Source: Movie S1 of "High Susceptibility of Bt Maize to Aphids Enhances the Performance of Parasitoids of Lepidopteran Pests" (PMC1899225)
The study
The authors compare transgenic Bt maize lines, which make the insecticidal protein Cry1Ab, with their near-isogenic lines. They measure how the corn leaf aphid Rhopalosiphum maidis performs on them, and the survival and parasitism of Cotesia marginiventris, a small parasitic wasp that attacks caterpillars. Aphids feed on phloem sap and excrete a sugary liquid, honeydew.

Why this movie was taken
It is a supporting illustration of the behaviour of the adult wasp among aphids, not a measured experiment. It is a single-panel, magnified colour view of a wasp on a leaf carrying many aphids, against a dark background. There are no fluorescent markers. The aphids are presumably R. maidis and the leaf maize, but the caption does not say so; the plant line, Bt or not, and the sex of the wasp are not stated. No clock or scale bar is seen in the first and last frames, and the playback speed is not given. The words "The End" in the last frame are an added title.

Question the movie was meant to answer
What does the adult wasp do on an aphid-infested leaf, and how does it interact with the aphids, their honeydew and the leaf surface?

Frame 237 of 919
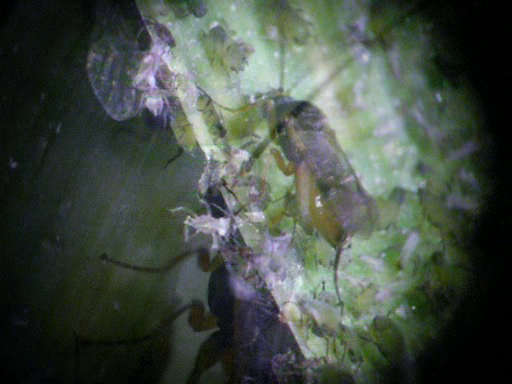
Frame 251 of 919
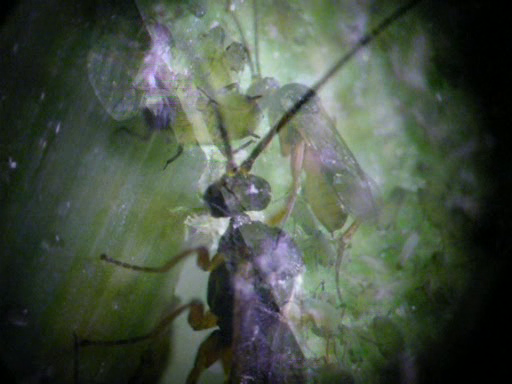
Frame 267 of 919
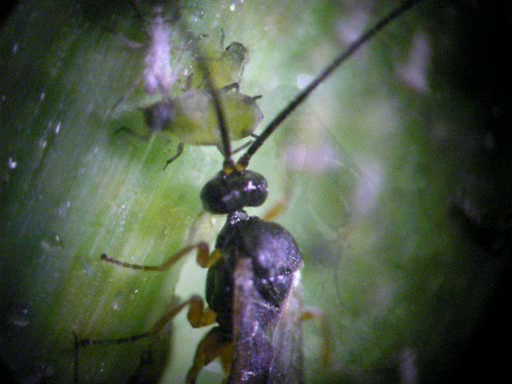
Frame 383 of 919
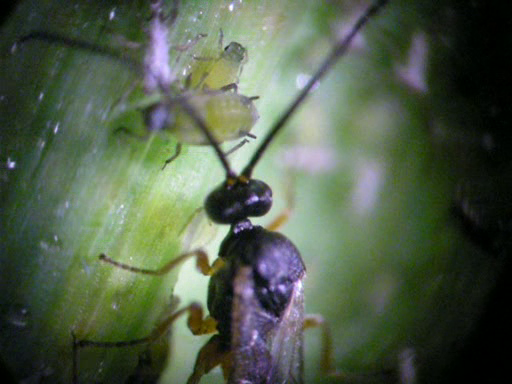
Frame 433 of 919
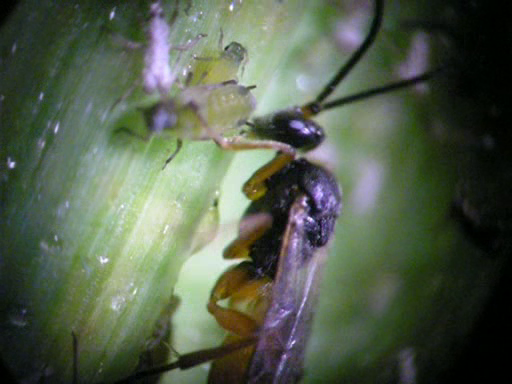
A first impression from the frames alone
Regular palp beat over one surface that loses rhythm before the wasp leaves. Seen: with the side legs planted, a slender palp-like appendage swings out and back about once every 12 frames, eight times in a row to about frame 365, then becomes irregular. The head later draws back (383) and the wasp turns away (from about 415). Known: insect palps carry taste and touch receptors and often move during feeding. Inference: this may be a lapping or tasting rhythm coupled to intake of a thin film, and its breakdown may mark the end of the food. If so, palp rhythm would report hidden feeding when no drop can be seen to shrink. Grooming or a spontaneous palp rhythm is not excluded, and playback speed is unknown.

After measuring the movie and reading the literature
Wasp's palp swings with its forebody rocking
While one small parasitic wasp held its mouth down on an aphid-covered leaf, a feeler beside its mouth was swung outward at 10 of 11 small backward rocks of its head and thorax, about one rock every 12 video frames, which looks like repeated licking or scraping strokes that go on almost until it leaves.

First, what failed. The claimed breakdown of rhythm before departure is not supported: strokes continue at 369, 385 and 397, 11 in all, and the longer late intervals are within chance, though three late intervals cannot exclude a small change. The tests that would show feeding, a view of the tongue, dyed food, a dry surface and a known frame rate, cannot be run on this movie.

What is seen is a wasp with its mouth held against the leaf. A thin, jointed, pale filament emerges from under its head, with a shorter one beside it. It is best read as a maxillary palp; a foreleg appears separately. It swings about once every 12 frames. The head and thorax rock backward at the same pace, while a neighbouring aphid stays still to 0.2 px.

Are the two in step? The first automatic tracker said so strongly, but a control with no palp movement reproduced part of its pattern. A ridge tracker gave a weaker link and a third tracker failed. I therefore scored the peak and trough frames by eye, shuffled and without labels. The palp was out at 10 of 11 rocking peaks and back at 10 of 10 troughs. I had seen the frames before, so this is not perfectly blind. It supports the coupling in this one bout.

Does it repeat? Similar rocking, without a resolvable palp, appears in one later shot of five tried. Two other usable shots show no clear 12-frame rhythm. It is therefore not a general mark of feeding even in this movie.

The best explanation is ordinary licking or scraping. Wasps and ants lick with a labio-maxillary unit that carries the palps, and honey bees pump the abdomen in step with the tongue. A palp swinging at each stroke fits this. But tongue, mandibles and liquid are hidden, so the mechanism is inferred. Mandibular scraping, independent tasting by the palp, and passive splaying of the palp remain open.

The source paper uses the movie to illustrate honeydew feeding and measures intake by weighing. None of its seven figures, nor the passages read, reports feeding movement. The nearest paper opened describes licking in Vespula germanica. What is left as new is small: palp and forebody in step in one Cotesia. Filming from below at a known frame rate, on dyed sugar film, water and dry surfaces, would decide what it means.

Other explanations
1. Mandibular scraping or tugging at dried honeydew or plant tissue, palp carried along (about 15%). For: quicker backward phase. Against: mandibles unseen; sampling coarse.
2. Tasting or drumming by the palp itself (about 12%). For: ant palps touch food and have their own muscles. Against: the forebody moves on the same beats, 10 of 11.
3. Palp passively splayed or dragged by rocking of unknown purpose (about 11%). For: in step with the rock. Against: 2-10 px of rocking seems small for the large swing of a roughly 35 px palp (inference); not tested.
4. Grooming or foreleg tip (under 2%). Against: jointed filament from under the head; foreleg seen separately.
5. Camera shake, dissolve, looped footage or tracker artefact as the whole account (under 1%). Against: still aphid, no loop and shuffled reading by eye; tracker artefact is real but partial.

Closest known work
Nearest: PMC8878355 (opened by keyword): Vespula germanica takes sugar water by licking movements of the labio-maxillary complex or by dipping and sucking; the maxilla bears the palp. Same kind of mechanism. Left as new: palp swing in step with forebody rocking, and its frame period, in one Cotesia.
PMC10577024 (opened by keyword): ants lick with the maxillolabial complex, or suck; palps touch food. No palp beat in the passages read.
PMC8465255 (opened by keyword): honey bees lap at about 5 Hz with abdominal pumping in step with the tongue. Body movement coupled to lapping; differs in body part and tongue.
PMC4244122 (opened by keyword): orchid bees move the proboscis rhythmically after feeding, to evaporate water; different function.
PMC10231114 (opened by keyword): Aphelinus mali scored as fed after mouthpart contact over 5 s; no rhythm in passages read.
Other search hits were not opened. Ten searches found no paper on palp rhythm in a feeding braconid; they cover open titles and abstracts only.

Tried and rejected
Loss of rhythm after 365: not supported. Food-depletion trends in interval or amplitude: not significant. Original palp tracker as proof of coupling: rejected after a static-background control gave partly the same pattern; ridge tracker weaker (r=0.57), lab-median tracker failed. Replaced by a shuffled reading by eye, 20 of 21. Rhythm in every feeding shot: rejected; 143-221 gave a thorax fit near 20 frames instead (R2 0.48, null 0.28), and 563-699 only weak fits at about 8 or 22-24 frames. In 737-789 small movements with similar timing also appear in an aphid template beside the wasp (0.065 px against 0.48 px for the thorax), too small to explain the rocking. Palp there too coarse to score. Camera shake, loop and foreleg rejected. Head matching fails once the wasp turns, from about 415. No conversion to hertz: playback speed unknown.

